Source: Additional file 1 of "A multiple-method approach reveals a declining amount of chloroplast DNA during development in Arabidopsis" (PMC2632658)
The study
The authors compare the amount and structural form of chloroplast DNA in Arabidopsis thaliana (Col) shoot tissues of different ages, using DAPI staining, quantitative PCR, blot-hybridization and microscopy of single DNA molecules.

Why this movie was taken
It belongs to the part that sorts chloroplast DNA by structure, according to how far its fibers are connected to each other or to a dense core. Isolated chloroplasts were embedded in agarose and lysed overnight with detergent, salt and proteinase K, so the DNA is left in the gel; no living cell is filmed. The DNA is stained with ethidium bromide (bright on dark, greyscale) and seen by fluorescence microscopy. Single panel. A field of 10–12 V/cm is applied in 1× TBE, anode to the left; after 320 s it is reversed, anode to the right. One image every 20 s for 420 s (22 frames). No clock or scale bar is printed; the age of the source leaf is not given for this movie.

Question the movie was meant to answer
What is the structural form of this chloroplast DNA, and how do its parts behave in an electric field and when the field is reversed?

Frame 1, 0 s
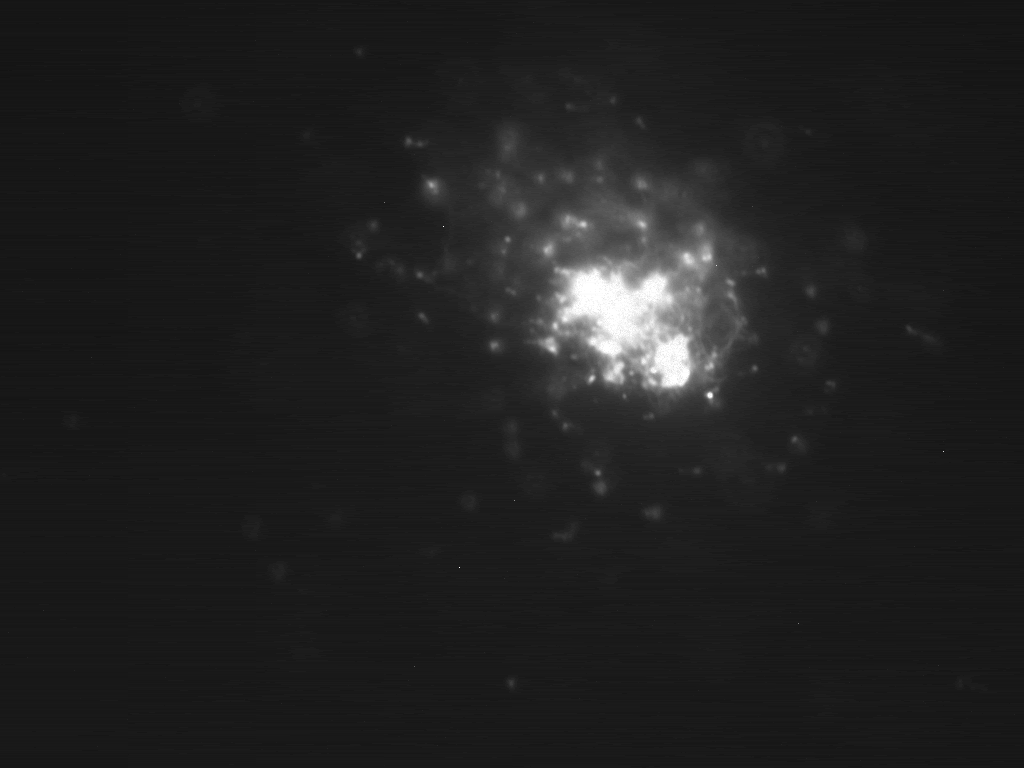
This is the DNA left behind by lysed chloroplasts. In the living plastid, many copies of a roughly 154-kb genome are packed with proteins into membrane-associated nucleoids. Detergent and proteinase K should have removed most of the membrane and protein, so the connections that remain are probably mainly DNA to DNA, while agarose keeps the molecules near where they were released. In other work, chloroplast DNA includes simple linear and circular molecules as well as multigenomic branched complexes, the latter thought to arise through recombination and replication.

Ethidium shows a dense, lobed core with a compact mass at one edge, too bright to resolve inside. Fine fibers loop out from one flank, and a halo of separate-looking spots surrounds it, many blurred because they lie at other depths in the gel. The spots could be free, coiled molecules or the condensed ends of fibers too faint to see. The core could be one complex or DNA from several clumped chloroplasts.

The fibers share no common direction, so the DNA still looks relaxed. The field will pull its negatively charged backbone toward the anode: free linear molecules should migrate away, tethered fibers should stretch and stop, and reversal should swing them about their anchor points.

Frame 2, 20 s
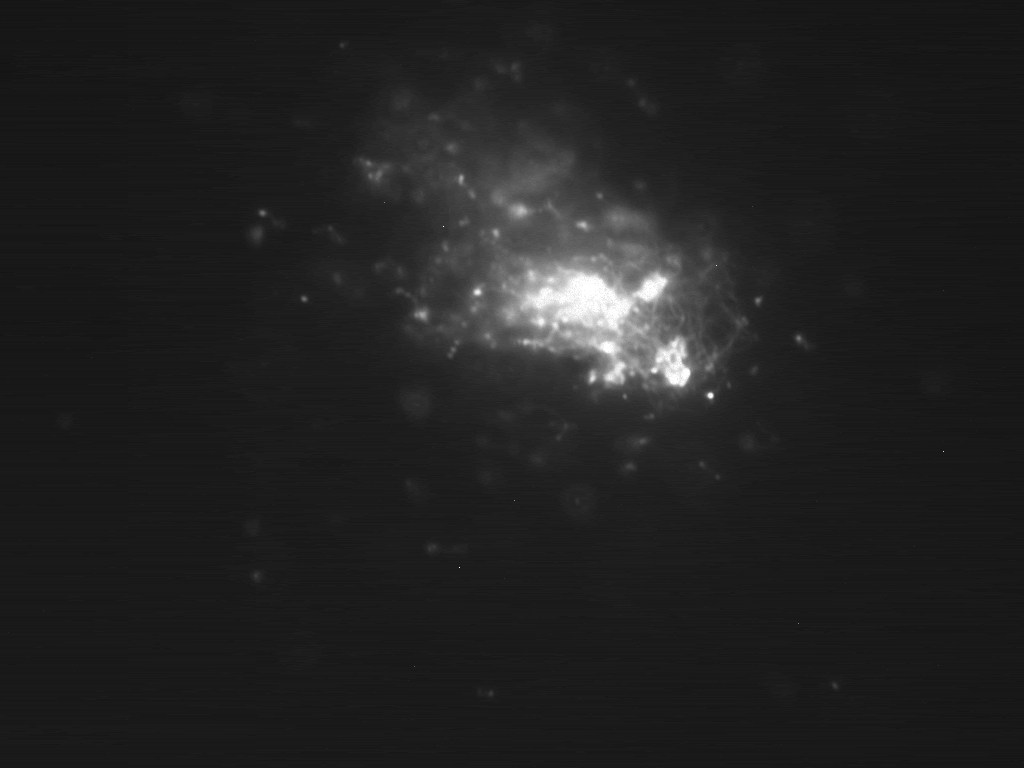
The field is now drawing the chloroplast DNA out of its dense core toward the anode, but not as a single body. The main mass has shifted and spread anodeward into a graded front of fibers and beads. The compact mass at the cathode-side edge has kept its place while losing brightness and opening into lumps, probably because DNA has been pulled out of it. A neighbouring bright point has not moved, so the gel itself is not drifting.

Between these lumps a mesh of fine fibers is now exposed, which suggests that the core's parts are linked, although overlapping strands could look the same. The loops on the cathode-side flank stay put, as expected if they are held at both ends or snagged on agarose.

The surrounding spots have mostly shifted anodeward, and a few now look like short beaded strings. With 20 s between frames, I cannot match each one, so whether they are free or tethered is still open.

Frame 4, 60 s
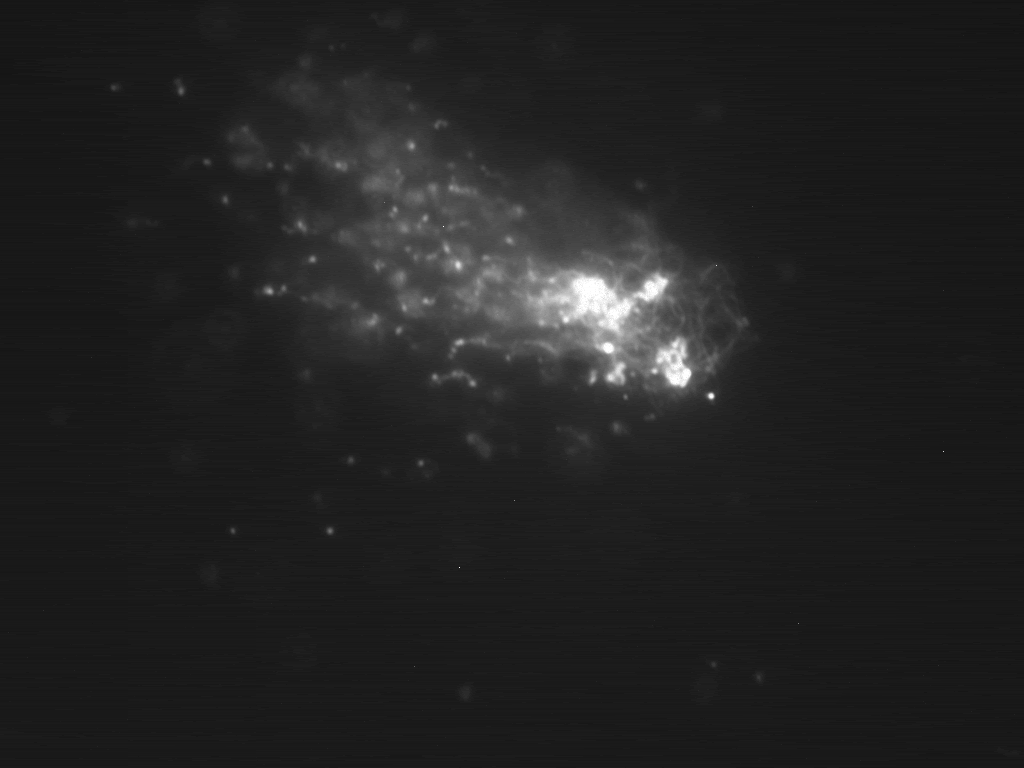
The chloroplast DNA is now separating into a part that stays anchored and a part that moves freely enough to follow the field. The anode side of the core has kept thinning, and its DNA has spread into a long plume of spots and short beaded strings whose front advances at both 40 and 60 s. The core's remaining lumps, mesh and cathode-side loops barely move, so the force is unravelling the edge of a held structure rather than dragging it whole through the agarose.

Along one edge of the plume, a fiber now runs from near the core toward the anode, ending in a beaded hook. It is probably tethered at its core end, with slack DNA bunching at its leading end or bending around gel strands, though its attachment is not resolved.

Spots on the cathode side have thinned out, which favours some being free molecules. The plume probably mixes these with the tips of faint tethered fibers; tethered ones should soon stop advancing.

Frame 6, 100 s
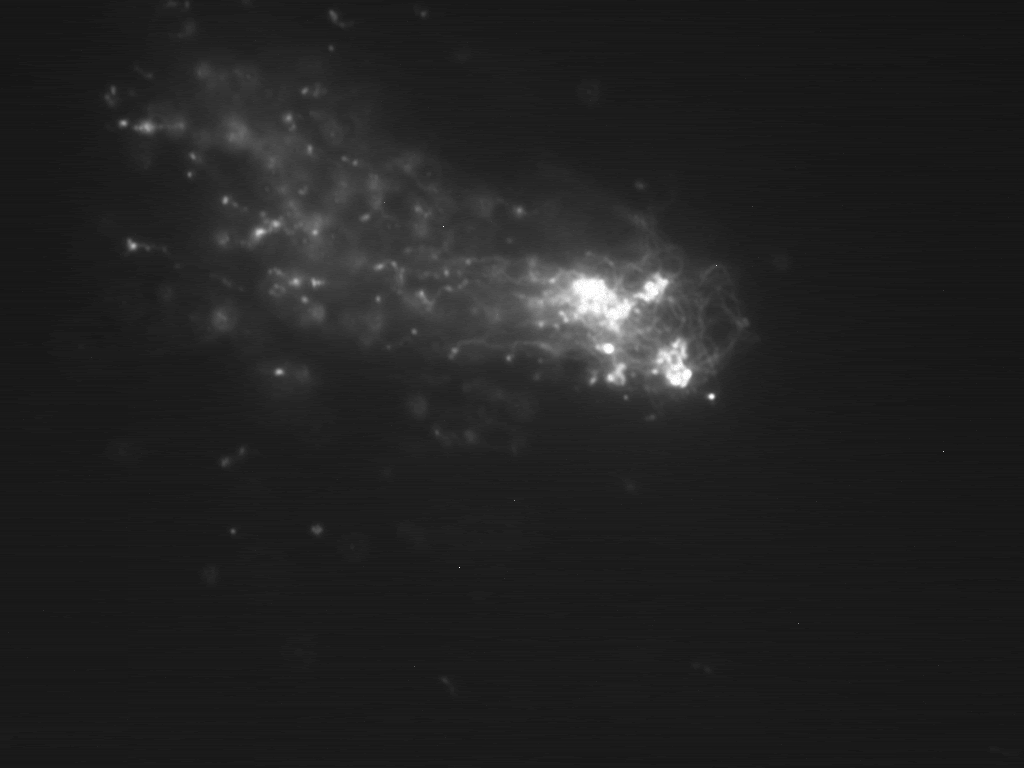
The chloroplast DNA is now sorting itself by attachment. The fiber with the beaded hook has kept its tip in nearly the same place since 60 s while the hook's beads faded, so it has stopped as a tethered fiber should; slack has probably been drawn out, although a snag on agarose could also hold it. Just outside it, a short beaded string appears to stretch into a thin thread by 80 s, then gather into a bright head with a faint tail farther anodeward. If this is one molecule, it is free, and the change fits the stretch-and-contract cycles known for long linear DNA threading through gels.

The plume has moved on, thinning the zone it left and exposing fine, field-aligned fibers still reaching from the core. This supports a large free fraction in the plume. The core's lumps and cathode-side mesh hold firm. One isolated spot keeps its place from 60 to 100 s, although no sharp spot lay there at 20 s. It probably migrated in and stalled, caught on a gel strand, which makes fixed debris less likely.

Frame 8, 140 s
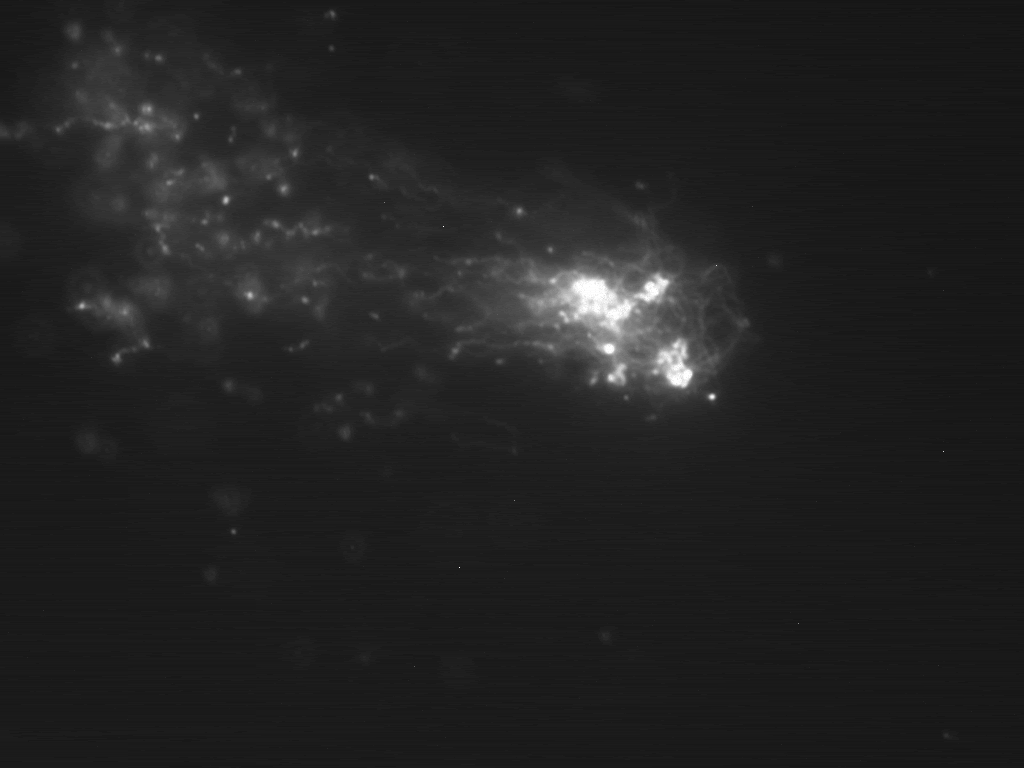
The DNA that can travel freely is now parting from the DNA that is held. The plume moves farther anodeward at both 120 and 140 s and its leading string reaches the edge of the view, leaving a sparse zone behind it. In that zone a brush of fine, field-aligned fibers still reaches from the core. The hooked fiber's tip stays in place, and the lumps and cathode-side mesh are unchanged. The accessible free DNA has probably mostly left, while the rest is restrained by connections or gel entanglement that this field does not break.

In the plume, a compact spot at 100 s may be the molecule that at 120 s forms a hairpin, with both arms pointing to the anode, and by 140 s a shorter string farther on. This fits a linear molecule snagging on an agarose strand and slipping off. A faint hairpin beside the core keeps its place from 120 to 140 s, so a fiber can also stall without visible attachment to the core; stopping alone does not prove tethering.

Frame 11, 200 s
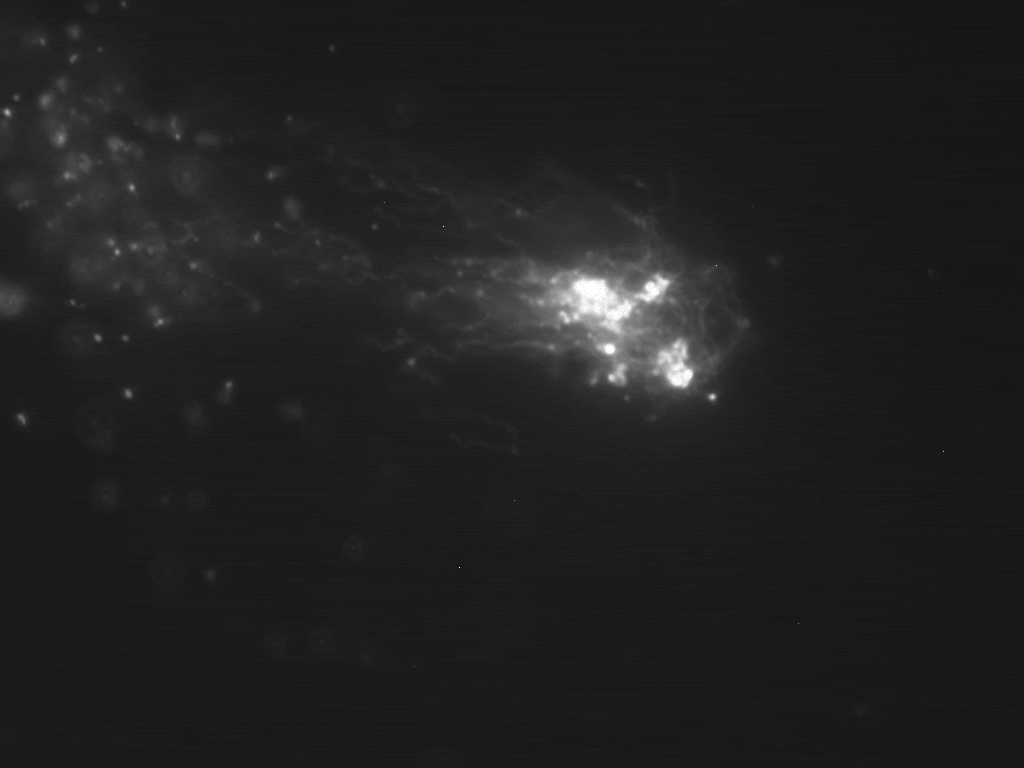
The freely moving chloroplast DNA is now leaving the view, and the fibers that stay reach farther from the core than they first appeared to. As the plume thins, fine fibers show in the cleared zone. A looped group far anodeward of the core keeps nearly the same place from 180 to 200 s, so it is probably held, although its link to the core is too faint to trace.

The hooked fiber needs a correction: its old tip holds at 160 s, but by 180 s a fiber along the same path reaches well past it, with a bright bead near its end. It had probably not run out of length, and slack or a snag may have given way. A small spot lies beside the tip at 160 s, however, so the added length may instead be a second molecule.

Most departing molecules appear as compact spots. The isolated spot that stood still through 140 s has left its place by 160 s, and a short string lies just anodeward of it. It was therefore probably a stalled free molecule, not debris, and such DNA moves in stops and starts. Other spots barely move from 180 to 200 s, and these may be either pausing or held. The core and stalled hairpin are unchanged.

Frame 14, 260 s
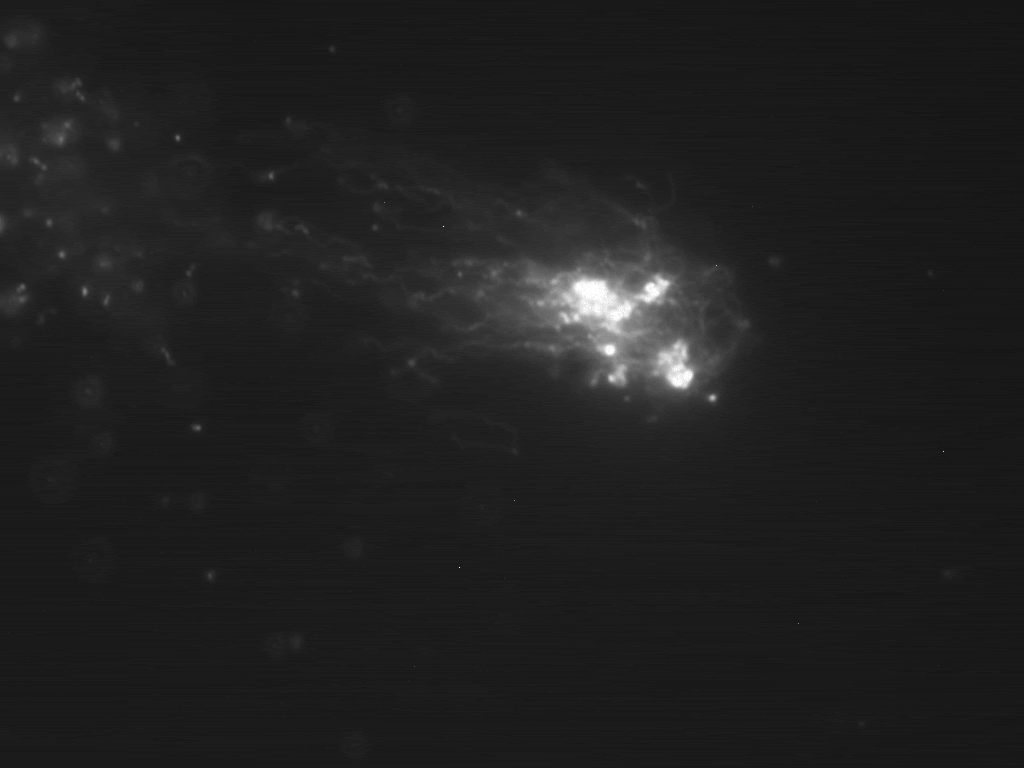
The chloroplast DNA has settled into a near-steady stretched state: the free fraction keeps draining toward the anode, while the held fraction no longer lengthens visibly. The plume is sparser at each step, yet the core, its cathode-side mesh, the field-aligned fibers and the far looped group all keep their places, as expected if pull and restraint now balance.

Some motionless spots are held for longer than a brief pause. Two anodeward spots have held still since before 200 s. From one, a faint thread reaches back toward the core, and by 240 s a diffuse tail also extends ahead of it toward the anode. A bead with DNA on both sides is probably not a fiber's leading end; it fits coiled DNA held at that point by a tether or a snag and starting to pay out. The other shows no thread and could be stuck or debris.

By contrast, what is probably one small molecule below the plume creeps anodeward in uneven steps, compact at 240 s and drawn into a short string at 260 s, consistent with free DNA threading through agarose. Field reversal should separate tethered from snagged DNA better.

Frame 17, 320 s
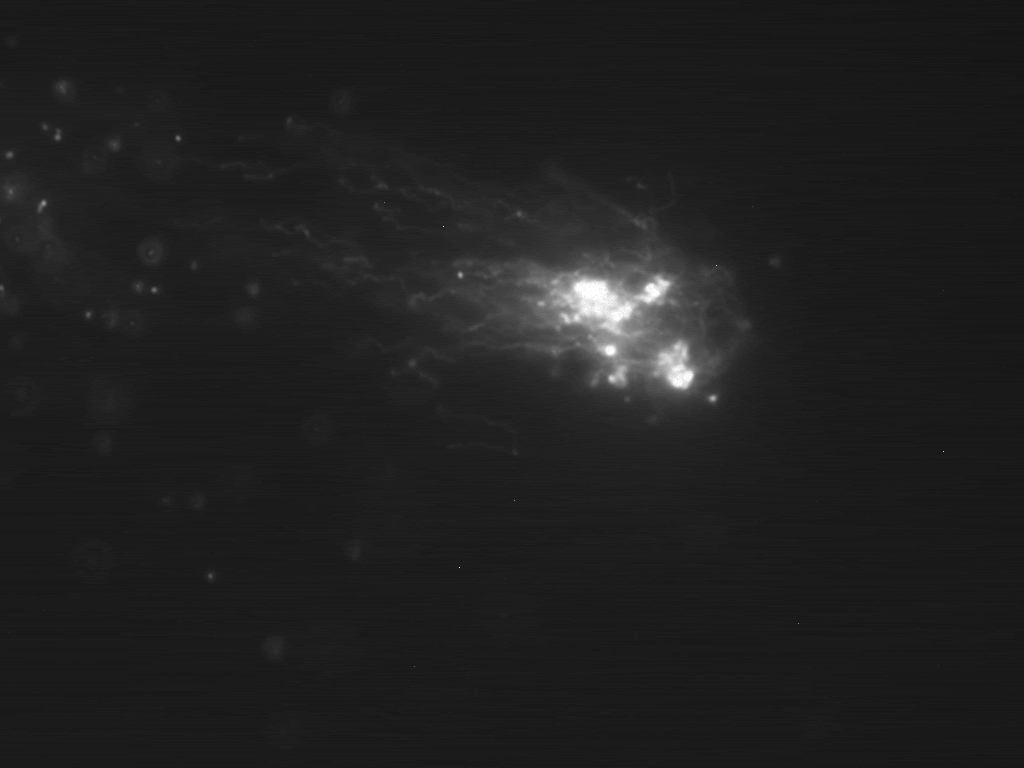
The chloroplast DNA is still stretched toward the original anode, giving a baseline for reversal: even at 320 s, the switching time, nothing visibly swings the other way. The core, its mesh and most field-aligned fibers keep their places while the mobile fraction thins further. A blurred mass leaves the far looped group after 260 s, exposing fibers that stay put, so that group probably mixed passing free DNA with held DNA.

The motionless bead with a tail fades by 320 s, leaving thin strands toward the anode while its base stays in the same place. Its coiled slack has probably unspooled from a snag or tether there. The other motionless spot still does not move.

Below the plume, a compact molecule waits until 280 s, then probably reappears at 300 s farther anodeward as a faint string, again stop-and-start travel. The hairpin's bend stays fixed while its arms rearrange slightly, as if hooked on agarose; reversal could unhook it.

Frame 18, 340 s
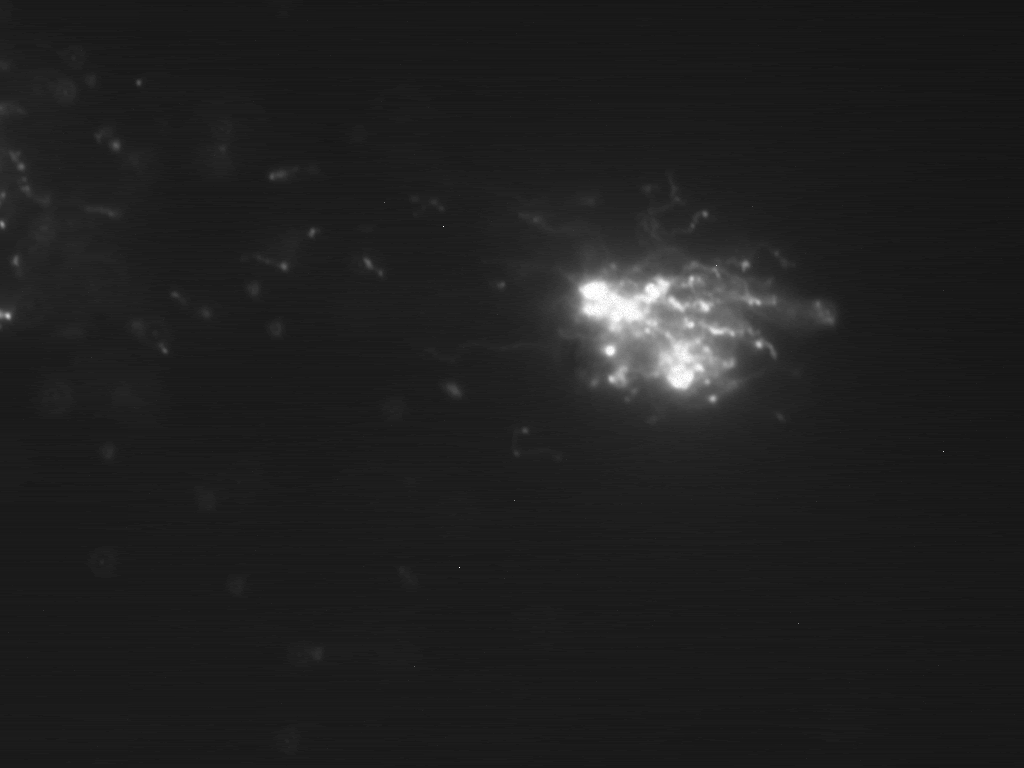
The field has reversed, and the held chloroplast DNA swings about its core like tethered fibers. Within 20 s the brush toward the old anode has largely collapsed, the far looped group has left its place, and thick beaded strands and a blurred bundle reach out on the opposite flank. The loops there, which had kept their shape for minutes, are no longer recognizable, so they were flexible DNA and not a fixed frame. The main lumps and neighbouring bright spots keep their places. This supports fibers anchored in a connected core, with the beading probably slack that is not yet pulled straight, although 20 s is too coarse to follow any one fiber from side to side.

Some DNA is held outside the core. One faint fiber, on the path of the formerly hooked one, keeps its old course, so it is probably caught at its far end. The hairpin has not unhooked: the short span between its two turns stays put while both arms change sides, one stretched and the other bunched into a bead. Far from the core, the bead that had been paying out keeps its place while its tail swaps to the new anode side. The other motionless spot has left its place, so it was not fixed debris.

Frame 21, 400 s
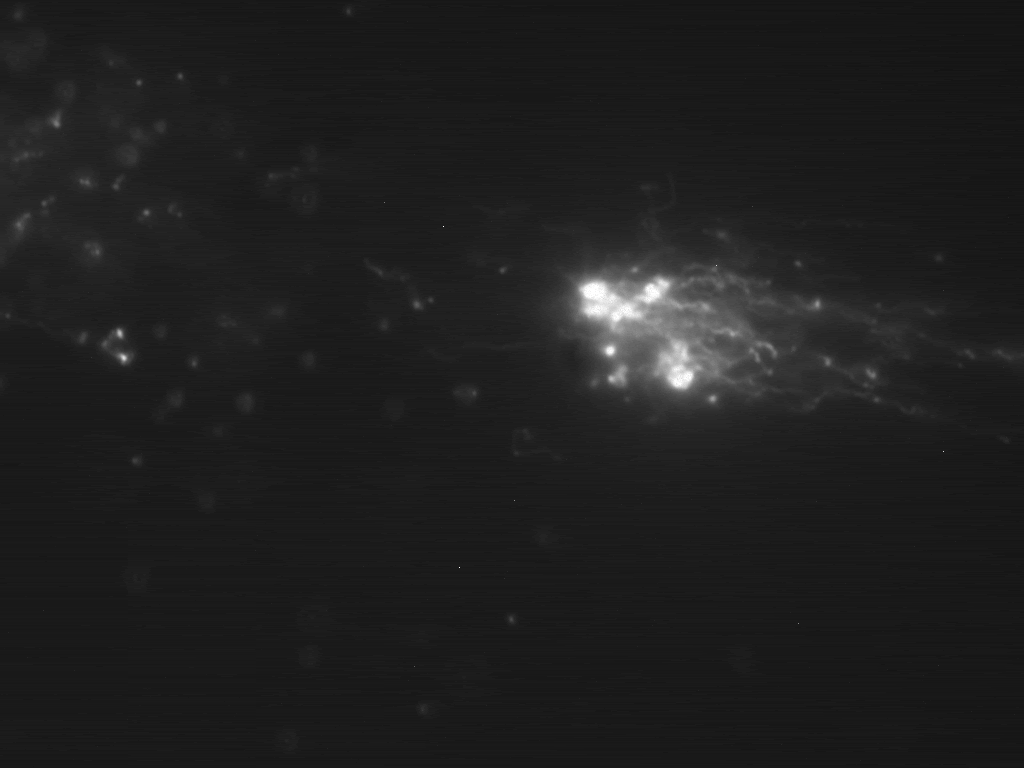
The held chloroplast DNA is unspooling toward the new anode. Bright clumps lead at 360 s, and by 400 s thinner, straighter fibers reach the edge of the view, as expected if coiled slack is drawn into tethered strands; some leading clumps may instead be free DNA. The core's lumps keep their places while DNA between them dims by about a quarter from 340 to 400 s, more than a neighbouring motionless point does, so bleaching alone probably does not explain it. From 380 to 400 s a bead and several hooked strands stay put while neighbours lengthen, so fibers probably differ in length or in where they are held.

Free DNA returns from the old anode side. One large beaded cluster re-enters, advances at each step and opens into a loop trailing a thin thread, perhaps a folded or branched molecule. Nearer the core, a snagged molecule seems to pay out from its fixed end, its bright bead shifting to the leading end.

The faint fiber on the old hook's path still points the old way after 80 s of reversed field, which strengthens the view that its far end is caught. The hairpin also remains snagged.

